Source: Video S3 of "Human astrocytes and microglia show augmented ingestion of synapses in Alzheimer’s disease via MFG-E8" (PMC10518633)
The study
The authors ask whether astrocytes and microglia take up synapses in Alzheimer's disease (AD), using human postmortem brain tissue and cultured human and mouse glia given synapse-enriched fractions (synaptoneurosomes) prepared from the temporal cortex of AD or control donors.

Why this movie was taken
It is part of the live uptake assay in primary human microglia, isolated with CD11b beads from peritumoral tissue removed during glioblastoma surgery and cultured for about a week. The cells were given AD synaptoneurosomes tagged with pHrodo-Red, a dye that is bright in acidic compartments such as phago-lysosomes. Grey is phase contrast, cyan is a nuclear dye (DAPI in the figure legend, Hoechst in the methods) and red is pHrodo. Single panel, 20x air objective, 37°C. The methods give one image every 5 min for phase-contrast videos, and the matching figure covers 2 h; no clock or scale bar is visible in the frames seen.

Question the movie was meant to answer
Does pHrodo signal change in these cells after synaptoneurosomes are added, and if so when, where and in which cells?

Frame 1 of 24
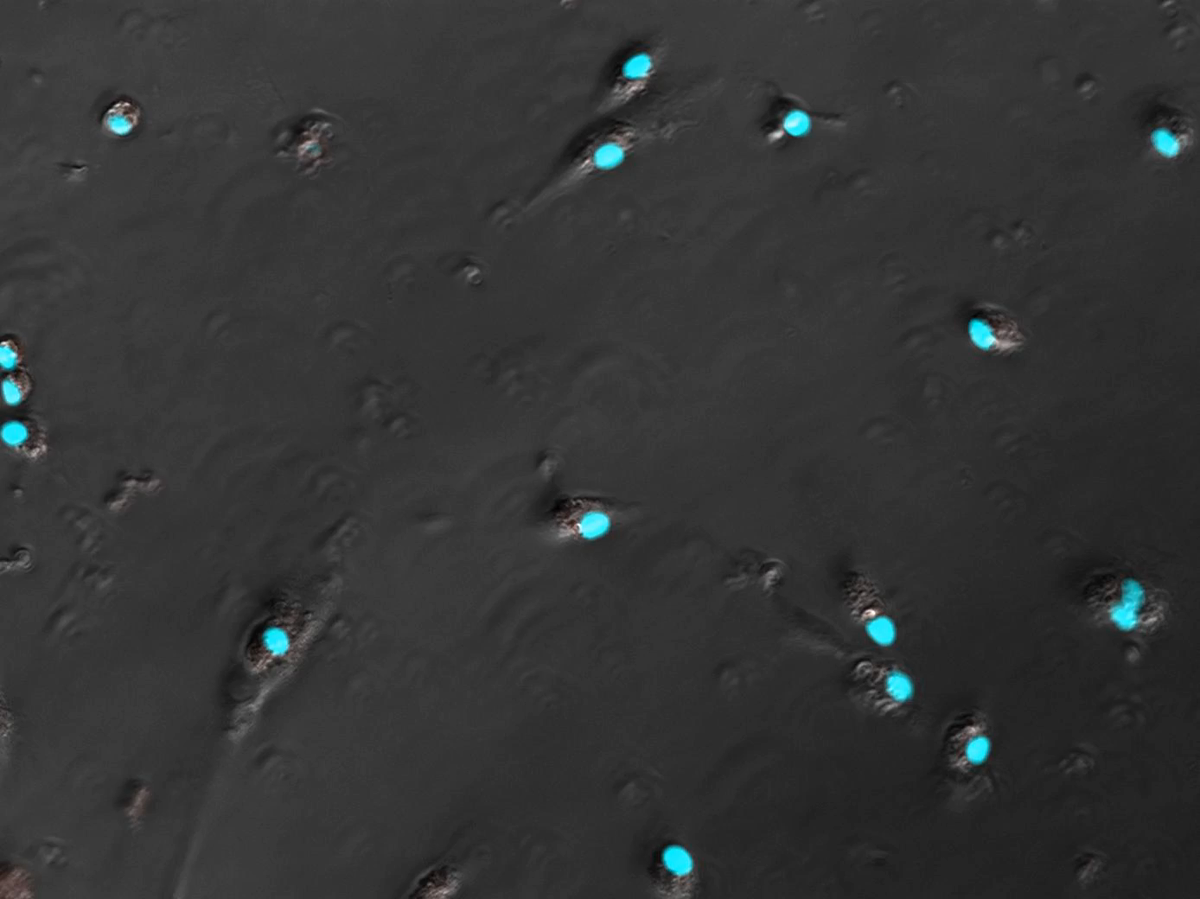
These are adult human microglia, the brain's resident phagocytes, sparse enough here that most act alone. A microglial cell that binds synaptic material normally wraps it in actin-driven membrane, seals it into a phagosome, then acidifies that compartment with proton pumps and fuses it with lysosomes, where proteases work. The pHrodo on the AD synaptoneurosomes reports that acidification step: particles that are merely bound should stay dim, so a rising signal inside a cell would mean material has been internalised and delivered to acidic compartments. It would not by itself show complete digestion.

At this point the cells are attached but show little acidified cargo. Several are spindle-shaped with long processes, while others are compact or rounded; one has a lobed nuclear signal, either an irregular nucleus or two overlapping cells. Their cytoplasm is packed with granules beside the often off-centre nucleus, as expected of vesicle-rich phagocytes. Only a faint pHrodo-channel signal lies over these granular regions. It could be the first uptake, or lipofuscin autofluorescence, common in adult human microglia, so it serves as the baseline. A similar faint signal in a few bodies without a labelled nucleus, probably debris or dead cells, also argues for caution. The small clumps between cells may be synaptoneurosome aggregates or debris, and are mostly dark.

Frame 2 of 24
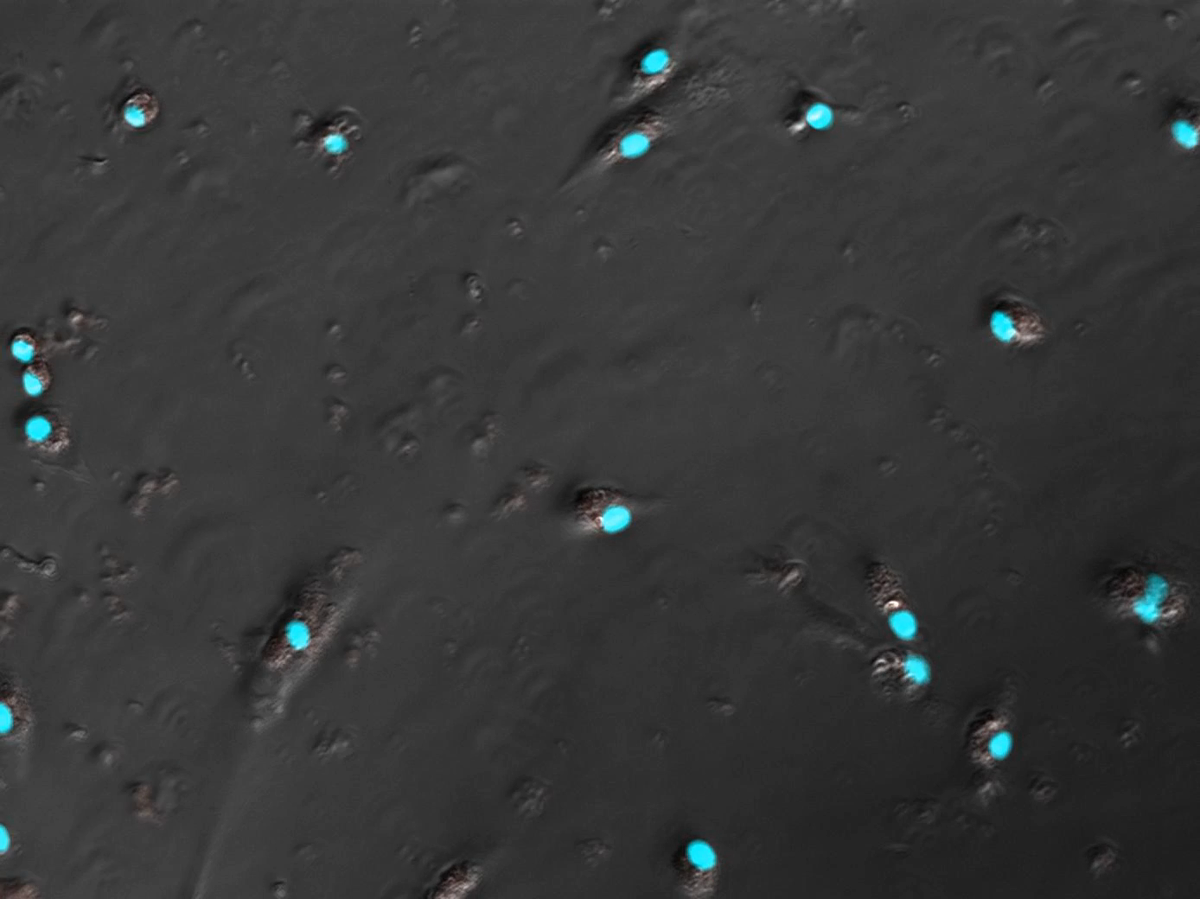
The added material is probably settling onto the microglia, but they have not visibly begun to acidify it. More small particles and short chains now lie between the cells, including new clumps beside the central microglial cell. These may be synaptoneurosome aggregates, although a small focus change could also reveal particles already there. Most carry little pHrodo signal, as expected of material still at neutral pH, and the faint signal over the granular cytoplasm stays near baseline. If uptake has started, binding and engulfment must come before the signal rises.

The cells are alive and restless beneath a whole-field drift. In one neighbouring pair, the lower cell's nucleus has moved toward its partner while its vesicle-filled cytoplasm rearranged, probably through actomyosin and microtubule forces. One spindle cell's long process looks shorter, suggesting retraction, though focus could contribute.

One body I called probable debris or dead now shows a clear nucleus, so it is a cell; its viability remains uncertain.

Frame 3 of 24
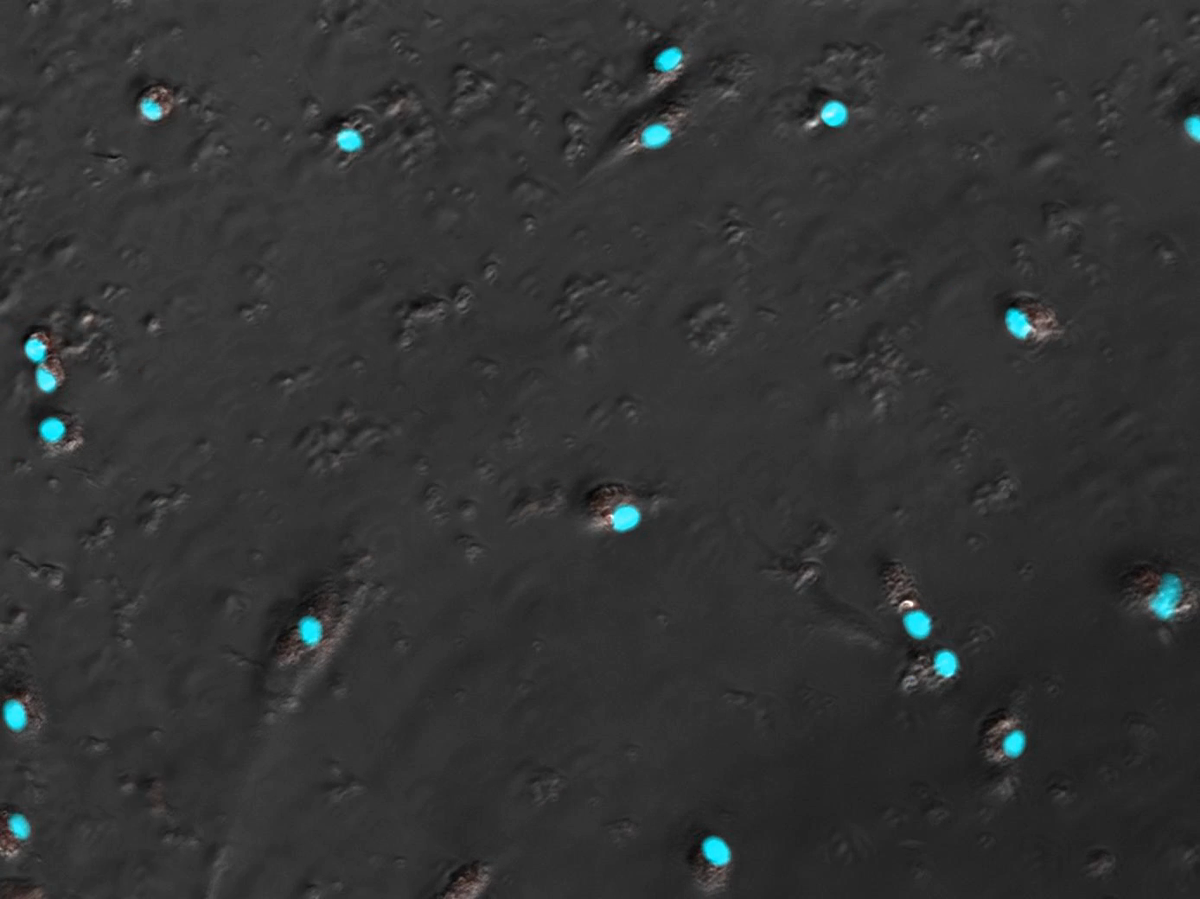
The synaptoneurosomes are now arriving in bulk, so the microglia go from having little within reach to being surrounded by potential cargo. Branched, grainy clumps have appeared across most of the cell-free surface, too widespread for the refocusing I allowed for earlier to be the main cause. They are probably membrane fragments sedimenting and sticking to each other. Several lie against microglia, including two cells near the top, where receptor binding could begin.

The clumps remain dim in pHrodo, as expected for material in neutral medium. Within cells, the signal stays close to baseline. A patch beside the lobed nucleus looks slightly stronger, but one step is not enough to call it acidification. Delivery is running ahead of detectable phagosome maturation.

In the neighbouring pair, the lower cell has flattened from a rounded body into an irregular one, and its nucleus has shifted sideways relative to its partner. That suggests active cytoskeletal remodelling, though not necessarily engulfment.

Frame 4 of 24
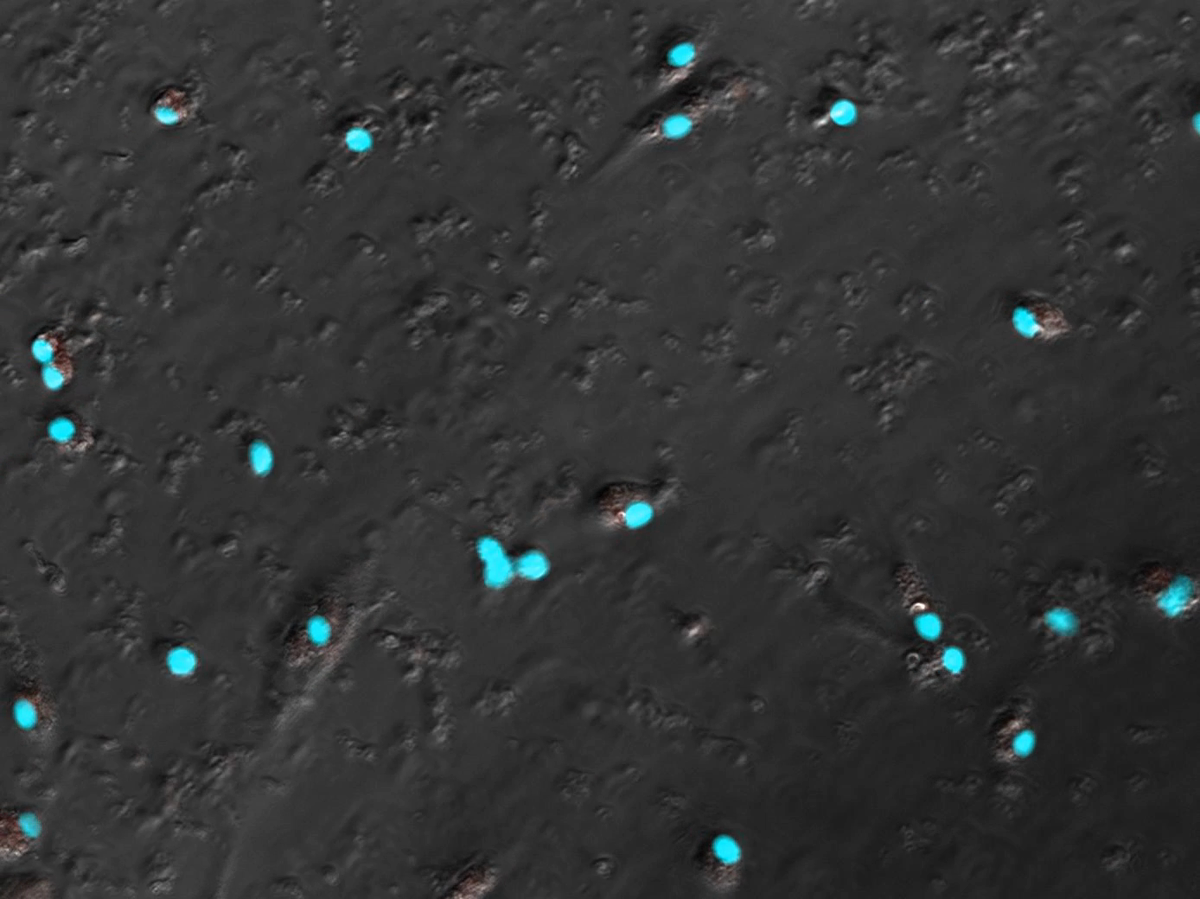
The microglia are still gaining cargo faster than they visibly acidify it. Synaptoneurosome clumps are now denser across the dish, including beside the central spindle cell, but pHrodo stays near baseline over the granular cytoplasm. The stronger patch I suspected beside the lobed nucleus has not clearly built up, so it gives no evidence of phagosome maturation.

Several labelled nuclei have appeared on previously empty ground, including a cluster near the central microglial cell. Cell division cannot explain this, because no parent cells were there. They have probably settled from the medium, either as nuclei carried over in the brain fraction or as loose, dying cells. Most lack the granular cytoplasm of the attached microglia, so they should not be counted as phagocytes yet.

In the upper spindle cell, the nucleus has advanced along the cell axis toward the end bordering a clump, beyond the general drift. This shows active nuclear movement; whether the clump attracted the cell is unknown.

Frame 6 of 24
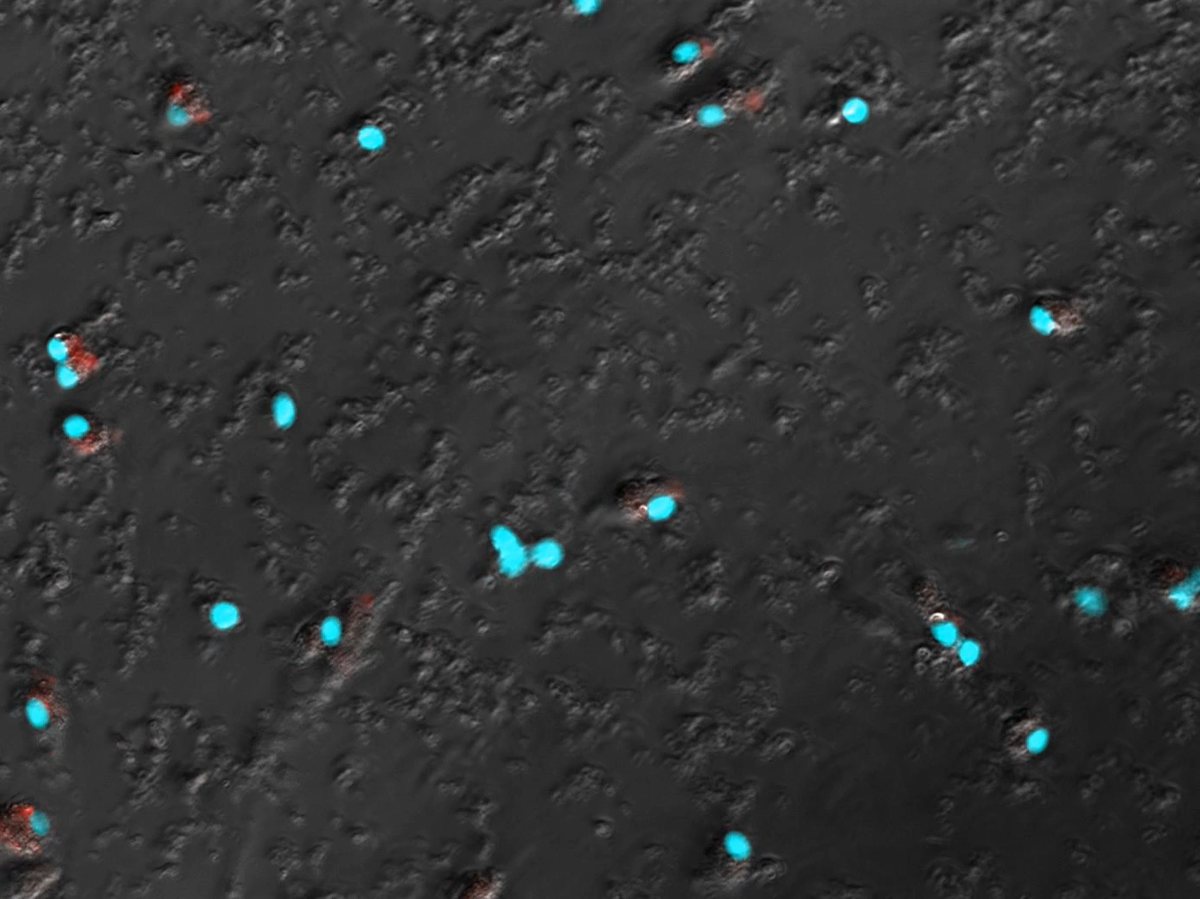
The microglia have begun acidifying internalised synaptic material. pHrodo rises faintly in several cells, then clearly, while the surrounding clumps stay dim, so the change is tied to cells. The strongest signal is in the upper cells of the left-hand group, the upper-left cell and a granular cell at the lower-left corner; the patch beside the lobed nucleus stays faint as that cell drifts out of the field. Stable lipofuscin would not brighten this way in several cells; proton pumping into new phagosomes is the likelier cause. At the stated 5 min interval, this follows bulk arrival by roughly 10-15 min, plausible for engulfment and early maturation.

The signal is patchy, in granular cytoplasm beside nuclei but also near cell ends. The central-left spindle cell first shows a spot at one end, then signal along its body, suggesting uptake at the periphery with acidification possibly starting before cargo reaches the nucleus. Several microglia remain near baseline, perhaps from less contact or slower maturation.

The newly settled nuclei show no comparable pHrodo rise. Two slid well beyond the general drift, supporting loose attachment.

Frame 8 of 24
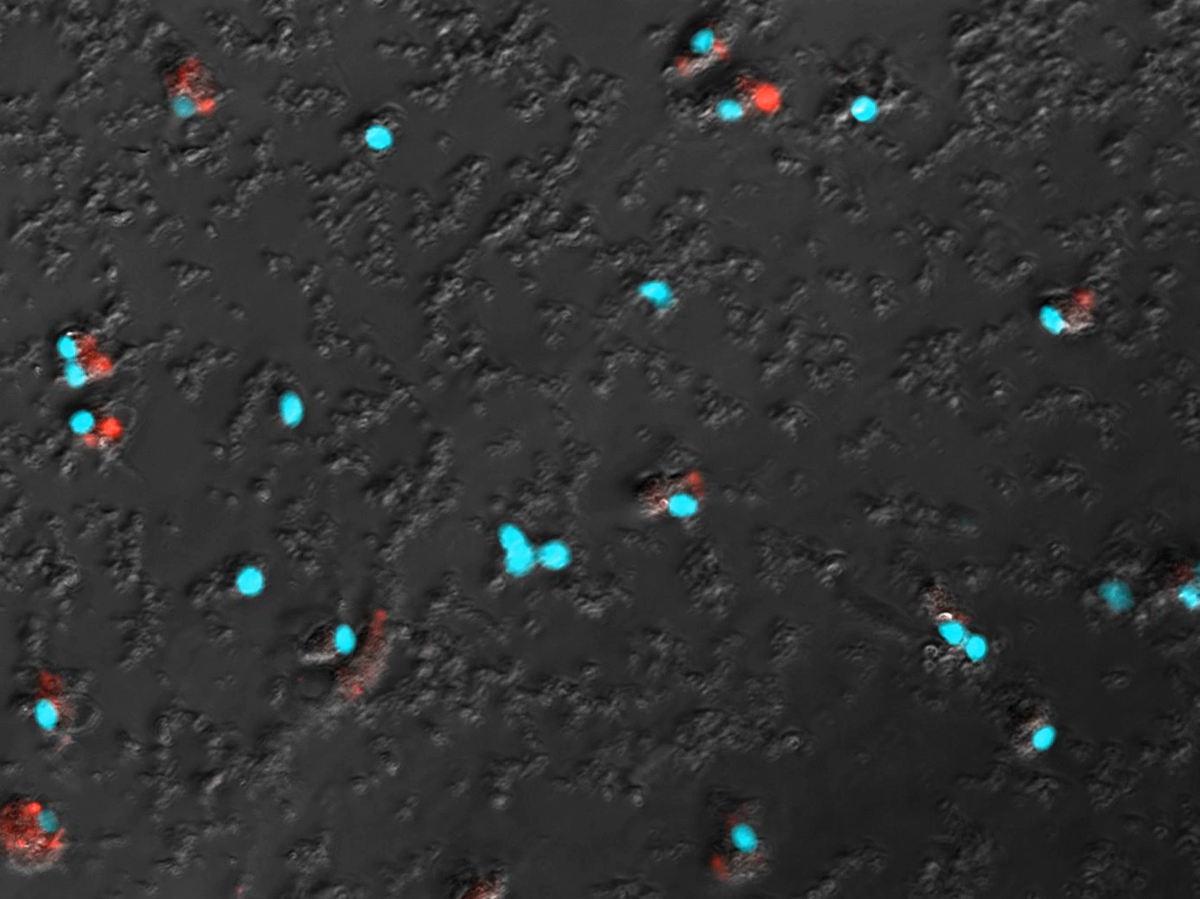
The microglia are now acidifying synaptic cargo quickly, and more of them have joined in. Over about 10 min, pHrodo rises in most granular cells while the clumps outside stay dim, which strengthens the case for uptake. In the lower cell of the left pair, a bright compact focus appears out from the nucleus, then lies closer to it one frame later. This is probably dynein-driven transport toward perinuclear lysosomes, although cell reshaping could also do it. In the upper spindle cell, a faint patch becomes a nearly nucleus-sized bright body, perhaps one large phagosome or tightly gathered vesicles.

Acidification is not synchronous. The lowest cell goes from near baseline to signal on two sides of its nucleus, whereas the lower-right pair barely changes. Thin curved veils beside two left-hand cells may be membrane ruffles.

The signal I assigned to the central-left spindle cell forms a curved band beside its nucleus and could belong to an overlapping cell. Nuclei lacking granular cytoplasm remain dark.

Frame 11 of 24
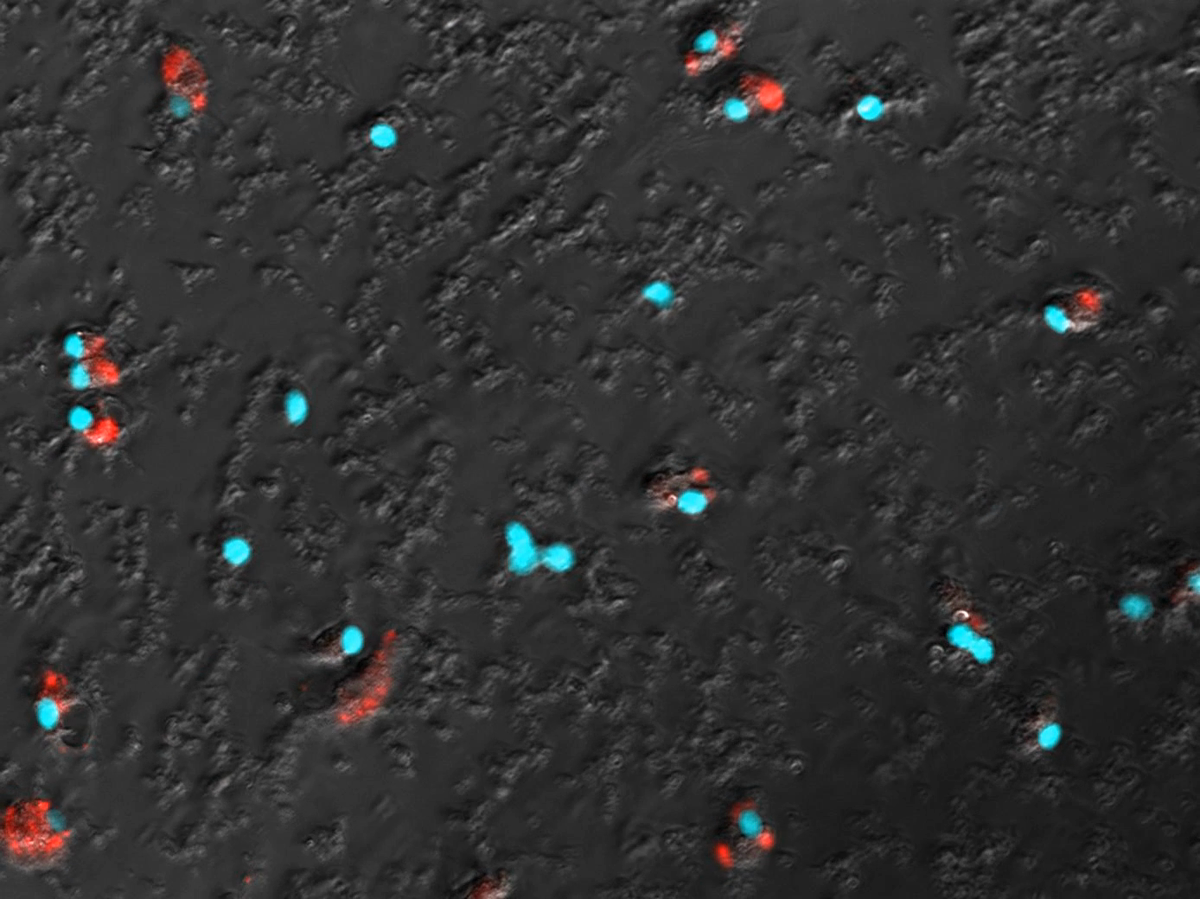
The microglia are now mostly concentrating acidified cargo, with only a few newcomers. In the lowest cell, faint patches sharpen over about 15 min into compact bright foci on both sides of the nucleus. The right-hand cell's pHrodo patch also intensifies. Continued proton pumping, fresh uptake and vesicle clustering or fusion could all contribute. The lower-right pair, previously near baseline, gains a small signal beside its nuclei, while its neighbour below barely changes.

In the upper spindle cell, the bright body keeps its compact, rounded outline while a fainter granular patch brightens beside it, on the side facing the cell's own cytoplasm. Newer acidified vesicles are probably gathering next to it; whether the body itself is one large phagosome or a tight cluster stays open. The central-left curved band brightens and becomes granular while cytoplasm at the adjacent nucleus stays dim. This supports a separate cell, though one unevenly loaded cell remains possible.

One pHrodo-dark nucleus I treated as loose advances steadily against the field drift, so it may belong to a crawling, non-phagocytic cell, perhaps a leukocyte.

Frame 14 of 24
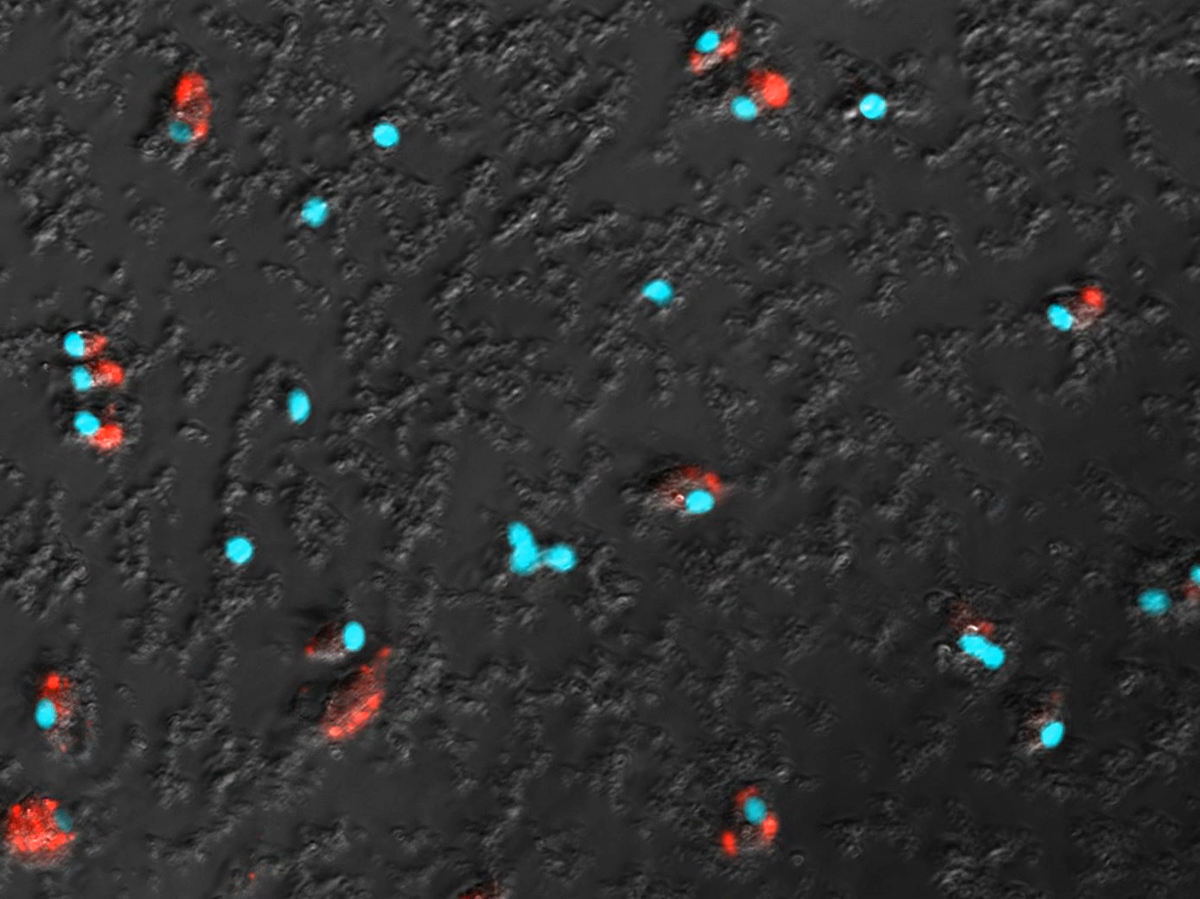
The microglia are still adding acidified cargo, including in cells that lagged. In the central spindle cell, pHrodo spreads over about 15 min from two spots into a larger patch beside and over the nucleus, while the granules at its other end stay near baseline. More phagosomes have probably reached low pH on that side, rather than one compartment simply brightening. The lowermost of the lower-right cells, almost unchanged before, gains a faint signal away from its nucleus. External clumps remain dim.

The central-left cell now has its own signal at the tip opposite its nucleus, while the curved body beside it broadens. This strengthens the two-cell reading, although the curved body still shows no labelled nucleus. The upper spindle cell's bright body enlarges by about a third. The upper-left cell backs away from its bright end by about one nuclear diameter, nucleus first, so a loaded cell can still move.

Beside two left-hand cells, the clear veil-bounded areas disappear and one gains granules and small pHrodo spots. The membrane may have folded back or a vacuole collapsed. Another nucleus arrives on empty ground and stays pHrodo-dark.

